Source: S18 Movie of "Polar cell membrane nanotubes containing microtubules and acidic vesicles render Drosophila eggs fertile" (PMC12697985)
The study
The authors use fly genetics, live imaging and immunostaining of Drosophila egg chambers to study a thin protrusion that the polar cells (two specialised follicle cells at the centre of the border cell cluster) extend late in oogenesis, and its part in forming the micropyle, the sperm entry channel in the eggshell.

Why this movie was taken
It is part of a test of whether JNK signalling in polar cells affects lysosomes there. It shows a late stage 13 egg chamber, upd-Gal4; UAS LAMP1-GFP; UAS bskDN: the polar cell driver expresses LAMP1-GFP (green, lysosomal marker) and dominant-negative Basket, which lowers JNK signalling. Control movies without bskDN were also made. Grey is transmitted light (DIC according to the methods). Single panel, confocal, 100x. No clock is printed; the methods give 1.5 min between images and the caption about 1 h in total, but the file has 24 frames, so exact timing is unsure. Scale bar 20 µm.

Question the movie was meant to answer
Where is LAMP1-GFP in polar cells expressing bskDN, and does its position change over time?

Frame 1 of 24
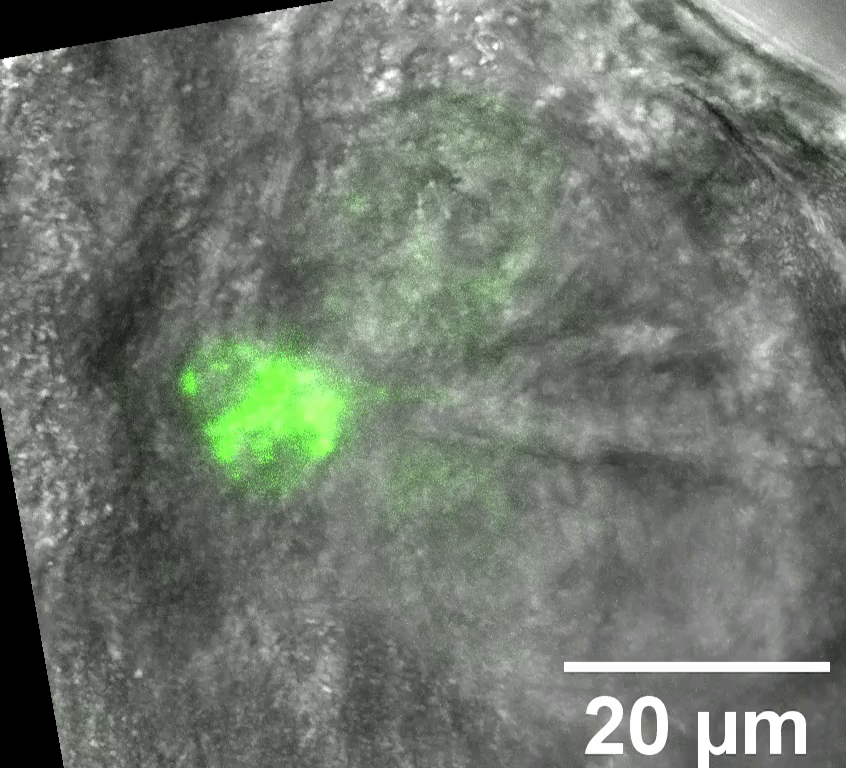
The two polar cells sit at the centre of the border cell cluster, which by stage 13 has long finished migrating and lies at the anterior of the oocyte. Here the follicle cells are completing the eggshell. The polar cells extend a thin protrusion, and the shell deposited around it is thought to keep an open channel, the micropyle, through which sperm later enters. Such a channel also requires the protrusion to be cleared, a job in which lysosomes could plausibly take part. The experiment lowers JNK activity only in polar cells, using dominant-negative Basket, and asks where their lysosomes then sit.

At the start, LAMP1-GFP is concentrated in the polar cell bodies, a compact mass about 11 by 9 µm. The strongest signal is merged and near saturation, so most individual lysosomes and the border between the two cells cannot be resolved. A dimmer rounded area with a bright spot at its edge is probably a nucleus, which excludes the marker. A faint thread leaves the cell bodies and can be followed for about 8 µm, so the polar cells do have a protrusion, but it carries little LAMP1-GFP beside the packed soma. Weak haze over neighbouring tissue may be autofluorescence or out-of-focus signal. Whether this soma-heavy distribution reflects reduced JNK needs the controls; whether it persists needs later frames.

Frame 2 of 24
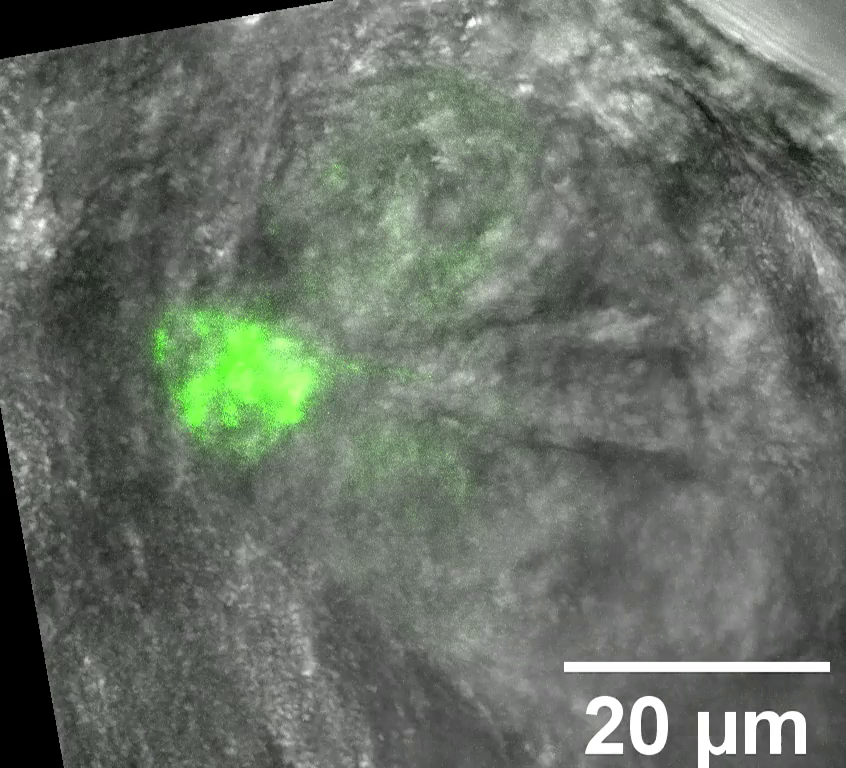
The polar cells keep almost all their LAMP1-GFP in the cell bodies, so over this one interval the lysosomal pool shows no net shift toward the protrusion. The whole cluster moves about 3 µm, and the hazy neighbouring tissue moves much the same way. This is therefore mostly displacement of the egg chamber, from drift or perhaps contraction of any attached muscle sheath, rather than polar cell migration.

Within the cells, the large merged LAMP1 mass keeps its arrangement. The bright spot beside the probable nucleus becomes weaker and more drawn out along the cell edge, which could be a lysosome cluster spreading or simply a slightly different focal plane. A second dim, rimmed area on the opposite side is now a little clearer and may be the other polar cell's nucleus. The thread, still about 8–9 µm long, carries faint beads roughly 2 and 6 µm from the cell bodies. Similar swellings were there one frame earlier at about the same distances, so the little marker in the protrusion appears to stay put, although fast carriers could pass unseen between frames.

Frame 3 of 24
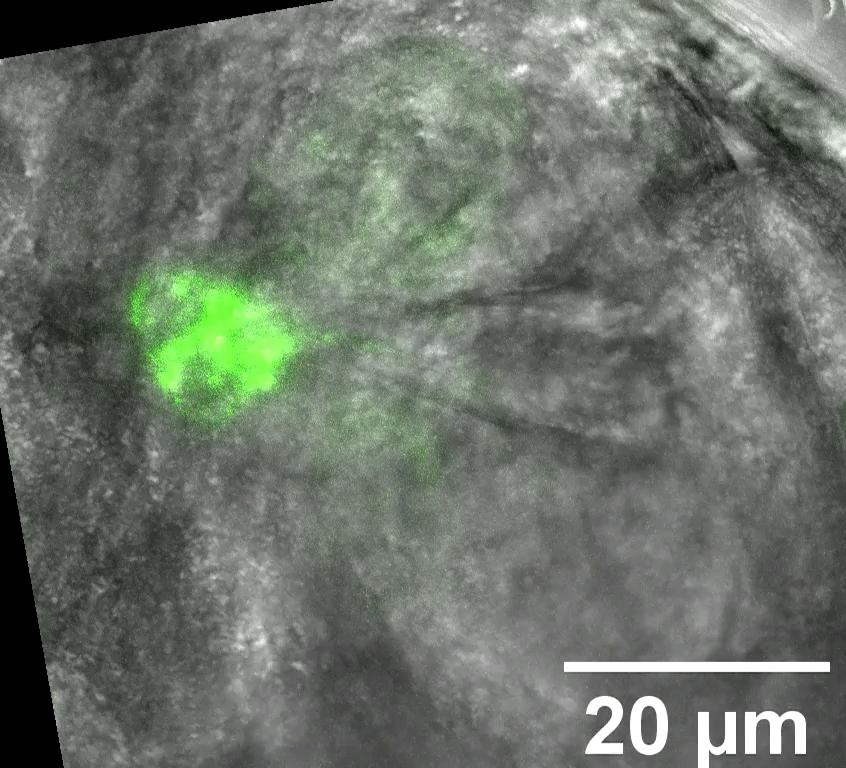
The polar cells still hold nearly all their LAMP1-GFP in the cell bodies, so the lysosomal pool shows no net move into the protrusion. The cluster shifts by about another 3 µm and the surrounding tissue moves in the same direction, so this is again mainly displacement of the egg chamber. Two long steps the same way suit steady drift better than muscle beating, since ovariole sheaths contract about 12 times a minute (PMC1526757).

Within the cluster, the two dim, rimmed areas on opposite sides are now clearer, supporting the idea of one marker-excluding nucleus per polar cell. The densest LAMP1 signal lies between them and toward the base of the protrusion, so the lysosomes appear to crowd the perinuclear cytoplasm. The signal looks fuller around both nuclei, but a small focal change could explain that without new lysosomes.

The two faint beads on the thread remain about 2 and 5–6 µm from the cell bodies. They give no sign of outward transport, although three frames cannot exclude slow or intermittent movement.

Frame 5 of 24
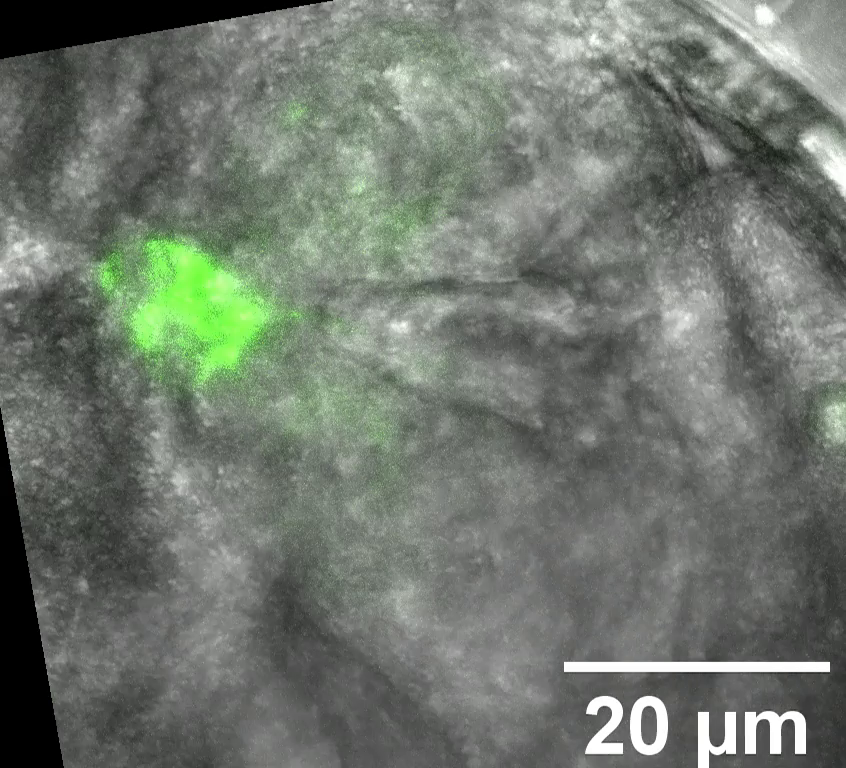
The polar cells keep their lysosomal pool in the cell bodies, still densest between the two nuclei and toward the base of the protrusion. What changes is the thinner periphery: the LAMP1-GFP rim around one nucleus fades progressively and is nearly gone, while the other keeps mainly a detached spot at its outer edge. Lysosomes could be gathering inward, but the transmitted-light texture beside the cells also changes, so a shift in focal plane is the simpler explanation. The persistent central mass argues against wholesale loss of the marker.

The cluster moves another 3–4 µm with its surroundings, although neighbouring regions move by unequal amounts. The egg chamber is therefore probably tilting or deforming slightly, rather than only drifting.

The small patch on the protrusion remains about 2 µm from the cell bodies. It may be slightly closer than before, but the difference is within the uncertainty of the blurred cell edge, so sustained transport is still not evident.

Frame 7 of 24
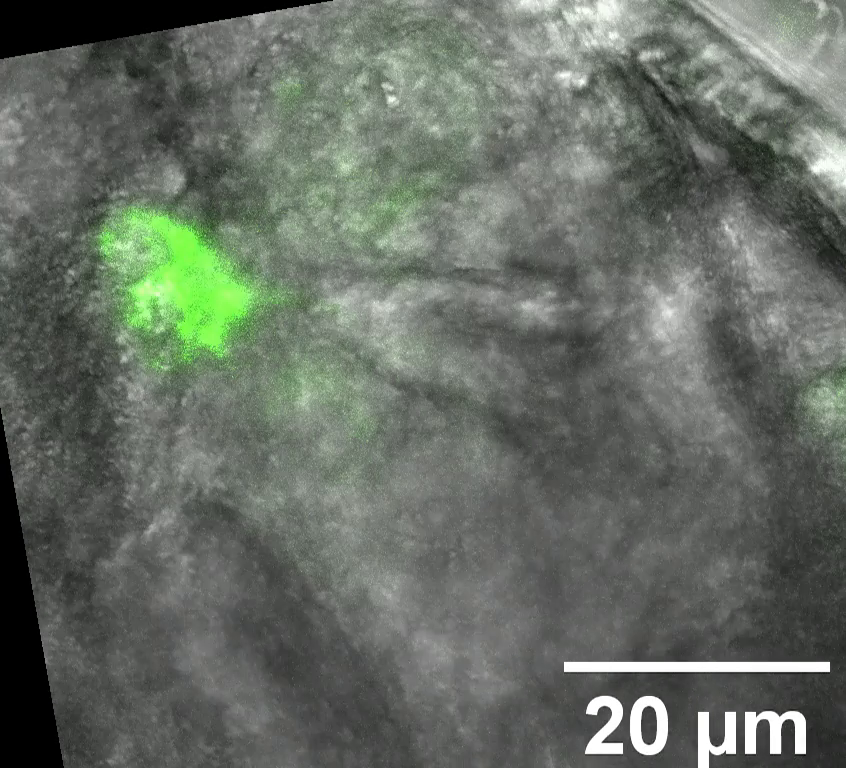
The polar cells still retain their lysosomal pool in the cell bodies, and the LAMP1-GFP rims around both probable nuclei return. The rim beside the detached spot reconnects first and is nearly continuous by the end, while a fainter rim reappears around the other nucleus. This quick reversal weakens the earlier idea of lysosomes gathering inward and favours a changing optical section, as does a rounded body newly in focus beside the cluster.

The densest LAMP1 signal now forms a band on the protrusion side of the nuclei, while the lobe between them on the far side becomes dimmer and grainier. Some lysosomes could be shifting toward the protrusion base, but tilt or refocusing could produce the same asymmetry.

The inner bead on the thread lies only about 1.3 µm from the cell bodies and blends into their tapered front. Beyond it the protrusion still shows as a faint line about 7 µm long, with a weak swelling near 5 µm. Neither bead has moved outward; the slight inward drift since the start is within the uncertainty of the blurred cell edge.

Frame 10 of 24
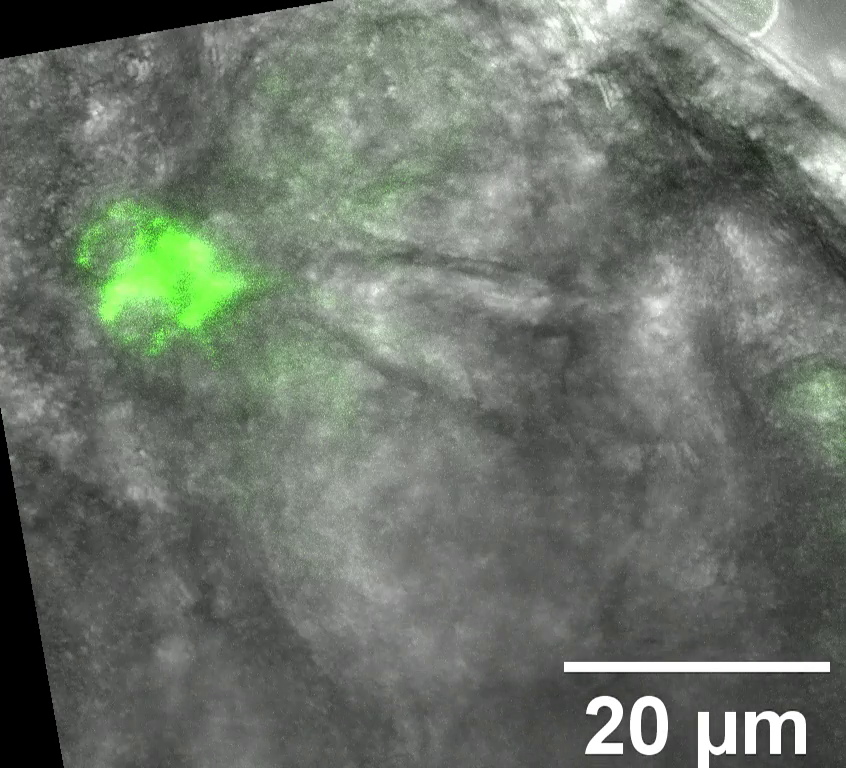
The polar cells keep their lysosomal pool in the cell bodies, and the lobe between the two nuclei, dim and grainy before, brightens step by step until it merges with the band on the protrusion side. This weakens my earlier suggestion that lysosomes were shifting toward the protrusion base. Lysosomes could have moved back, but a returning optical section is likelier, because both probable nuclei also become sharper, each a dim area about 4 µm across with a patchy LAMP1-GFP rim.

The protrusion remains a faint line of LAMP1-GFP that can be followed for roughly 6–8 µm, brightest at its base, with no clump leaving the cell bodies. It thins out about where a pale strip with dark edges begins. In control egg chambers with a labelled membrane the protrusion runs into just such a pale cone, so this is probably the forming micropyle; here the strip itself shows no clear LAMP1-GFP.

The cluster moves another 1–2 µm along with neighbouring tissue, so displacement continues more slowly.

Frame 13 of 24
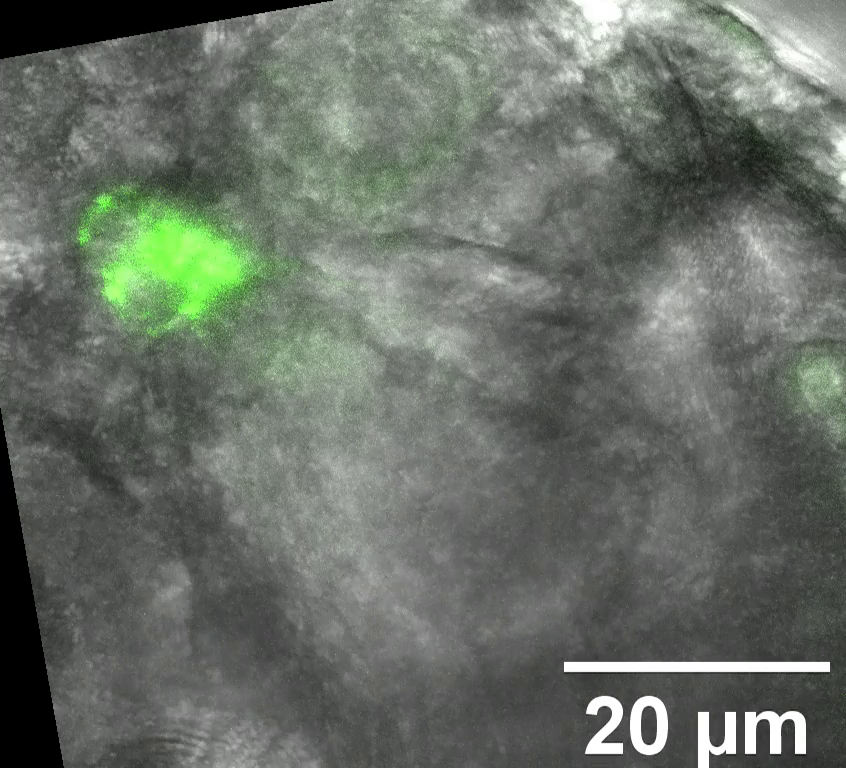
The polar cells still keep their lysosomal pool in the cell bodies, packed between the two probable nuclei and toward the protrusion base. Halfway through the movie, roughly 18–30 minutes depending on the true interval, this soma-heavy distribution has not given way to any visible net export.

The finer pattern does change. Around one nucleus, scattered LAMP1-GFP grains resolve into a thin outer arc, which then breaks into a few brighter spots, while the rim around the other becomes more complete. This sequence fits an optical section passing through a shell of lysosomes around each nucleus, although local lysosome movement remains possible. Some rim signal could also be newly made LAMP1-GFP in the ER and nuclear envelope, or marker at the cell surface.

A dim slit in the central mass also fills in, probably through blur or overlap. The protrusion is still there as a line traceable for roughly 5–8 µm, but dimmer and less beaded than at the start, so if anything its LAMP1-GFP content in focus is falling, not rising. The cluster's further shift of 1–1.5 µm is shared by its surroundings.

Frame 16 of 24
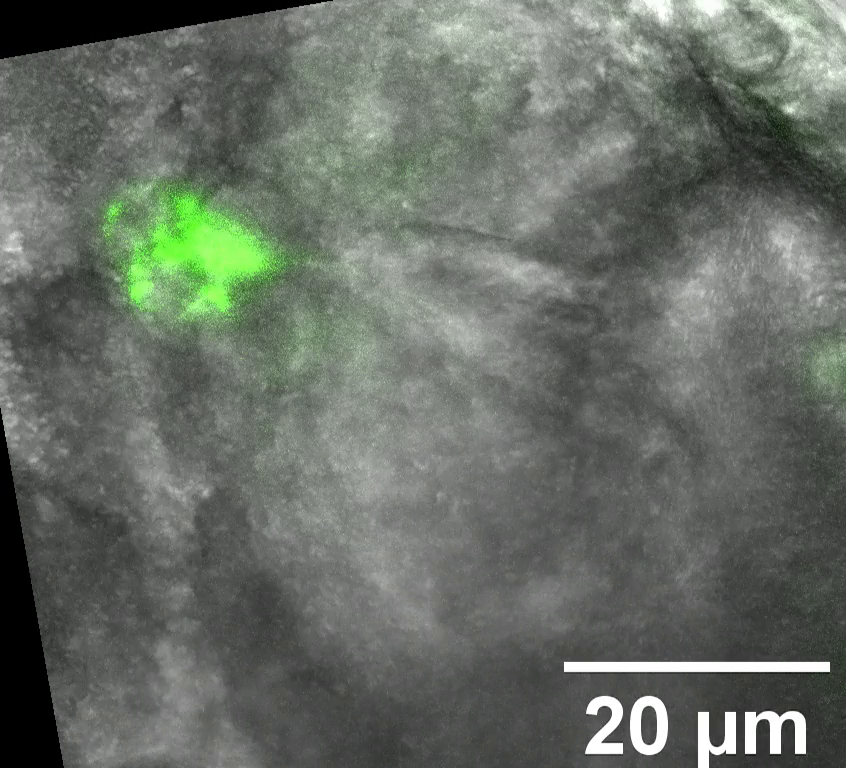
The polar cells still hold their LAMP1-GFP in the cell bodies, and the densest pool stays wedged between the two probable nuclei and the protrusion base. The pool becomes lumpier. The rim around one nucleus breaks into clumps about 1–2 µm across on its outer and protrusion-facing sides, and a lobe re-emerges beside the other nucleus. The protrusion-facing clump is not new: a bright body has occupied that flank since the start, merged with the main mass, and is only now standing apart. These clumps look more like clustered lysosomes than a smooth ER or nuclear-envelope signal, so they somewhat weaken that alternative for the bright rim, though not for the dim haze.

The egg chamber jerks while the middle frame of this interval is being scanned, tearing the cell edge into steps, so the changes in that frame cannot be read as lysosome movement.

From the tapered front of the cell bodies, a faint thread of marker still runs about 5–7 µm along the protrusion, dimmer than at the start and without beads. It shows no export. The cluster's roughly 2 µm displacement is at least partly shared by its surroundings.

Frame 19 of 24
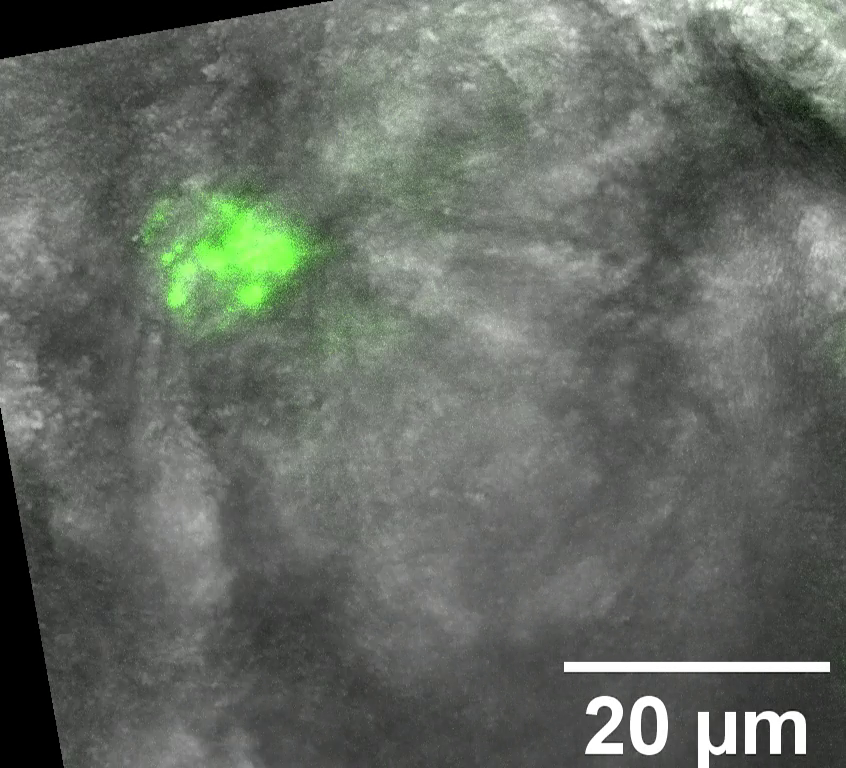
The polar cells still keep their lysosomal pool in the cell bodies, but part of it now reads as discrete clumps. The clump on the protrusion-facing flank of the nucleus whose rim broke up persists through the interval, rounding into a body about 2 µm across, nearly separate from the central mass. Its persistence while nearby tissue texture changes makes a real lysosome cluster, or one enlarged lysosome, more likely than a passing focal effect. Blur prevents choosing between these, and rounding alone does not show fusion.

The thinner periphery remains changeable: the rim around that nucleus fills in, turns speckled, then fades along its outer side. Marker at the other nucleus's outer edge dims, while small puncta separate from the central mass between the two nuclei. Shifting focus probably contributes, alongside possible short-range lysosome movement.

The main change lies in the protrusion. Its faint line is still traceable for about 5–7 µm until the last step, when all but the first 3 µm or so vanishes. So abrupt a loss, without any matching gain in the cell bodies, points to the thread leaving the focal plane rather than lysosomes withdrawing. No clump enters it. The roughly 3 µm displacement toward the protrusion side is shared by surrounding tissue, so it is not lysosomal export.

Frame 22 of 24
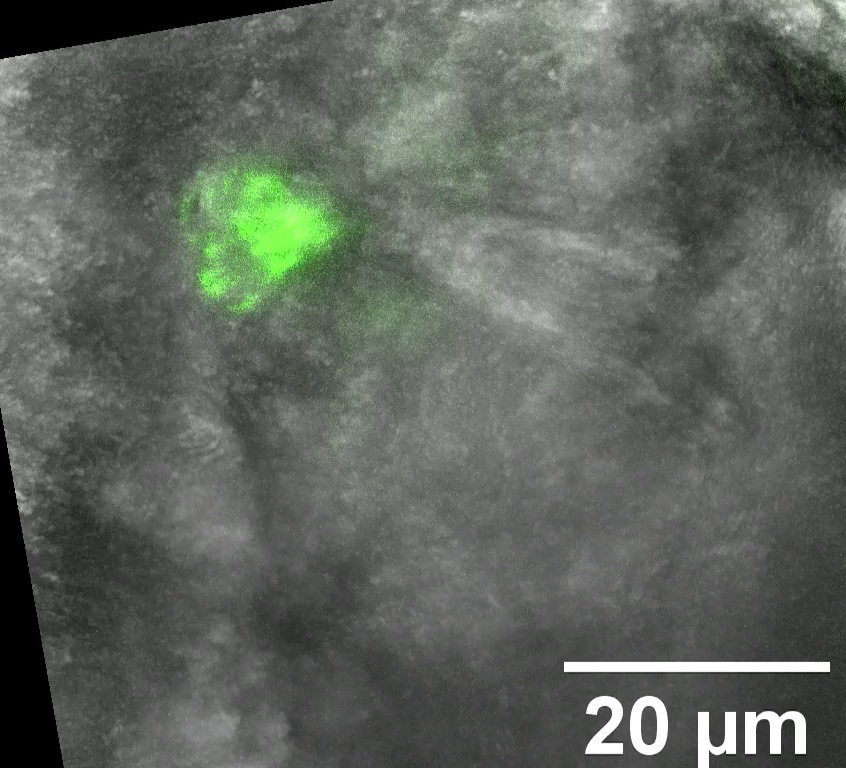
The polar cells still hold their lysosomal pool in the cell bodies, and its dense core now forms a wedge pointing into the protrusion base. The rounded clump beside one nucleus seems to rejoin this core, but it keeps its place and remains a distinct bright body with a narrow dimmer neck between them. It is therefore a lasting lysosome cluster, or one enlarged lysosome, held at the edge of the pool, and the apparent merging is mainly blur in near-saturated signal.

Around that same nucleus, LAMP1-GFP outlines a clear dim area about 4 µm across, with clumps persisting on its outer side. The outer spot at the other nucleus brightens, then fades. Signal between the nuclei also thins late in the interval, so lysosomes may be crowding toward the protrusion, but a similar asymmetry reversed earlier and a changed optical section could explain it.

Pale strips fanning out ahead of the cluster sharpen, possibly shell or cell borders around the micropyle. They carry no distinct LAMP1-GFP. The long thread does not return: only a taper of about 3 µm leaves the cell bodies. The cluster jumps about 2 µm in the first step and nearly 3 µm in all, largely with its surroundings, which fits a tilt that has carried the protrusion out of focus.

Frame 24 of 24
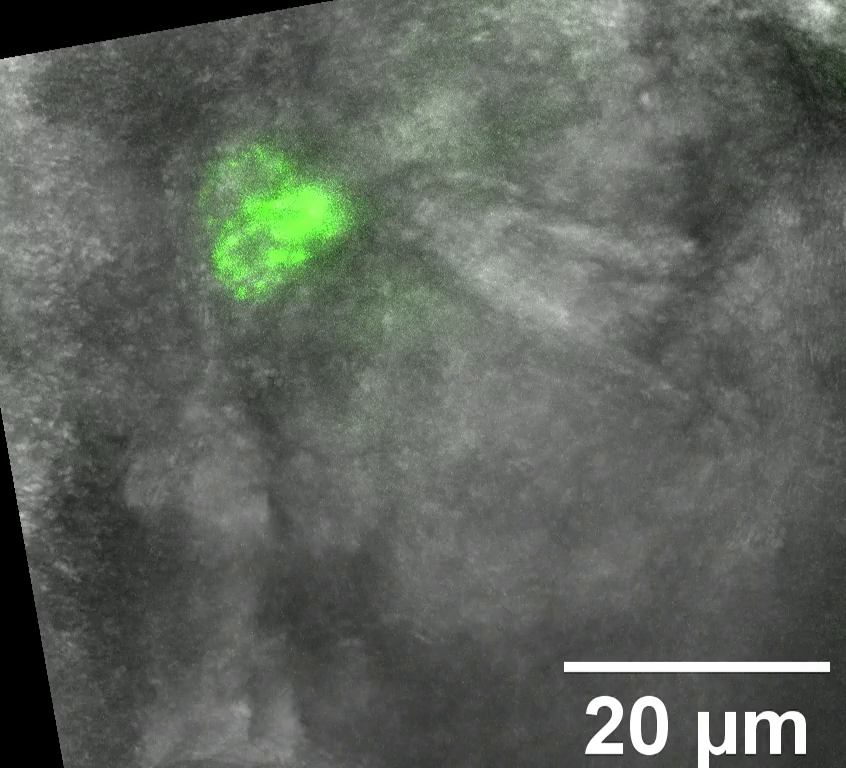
The polar cells end the movie with their LAMP1-GFP pool still in the cell bodies and no clump entering the protrusion, where only a taper of about 3 µm is visible. Over roughly 35–60 minutes, then, these JNK-reduced cells show no visible net export of lysosomes. In a control egg chamber without bskDN, by contrast, LAMP1-GFP puncta in the first few micrometres of the protrusion brighten and spread outward over a similar recording. This fits a need for JNK activity, though dim or fast carriers could be missed and the later part of this movie cannot see the outer protrusion.

Inside the cells, the dense core narrows to a compact mass at the protrusion base. The long-lived clump beside one nucleus now resolves into two puncta about 1–1.7 µm apart, which favours a cluster of lysosomes over one enlarged lysosome. An arm of signal also reappears between the nuclei, which weakens the suggestion of crowding toward the protrusion. Grainy rims now outline both probable nuclei, consistent with perinuclear lysosomes, but short-range rearrangement and a changing optical section remain inseparable. The cluster's shift of about 1.5 µm is at least partly shared by its surroundings.

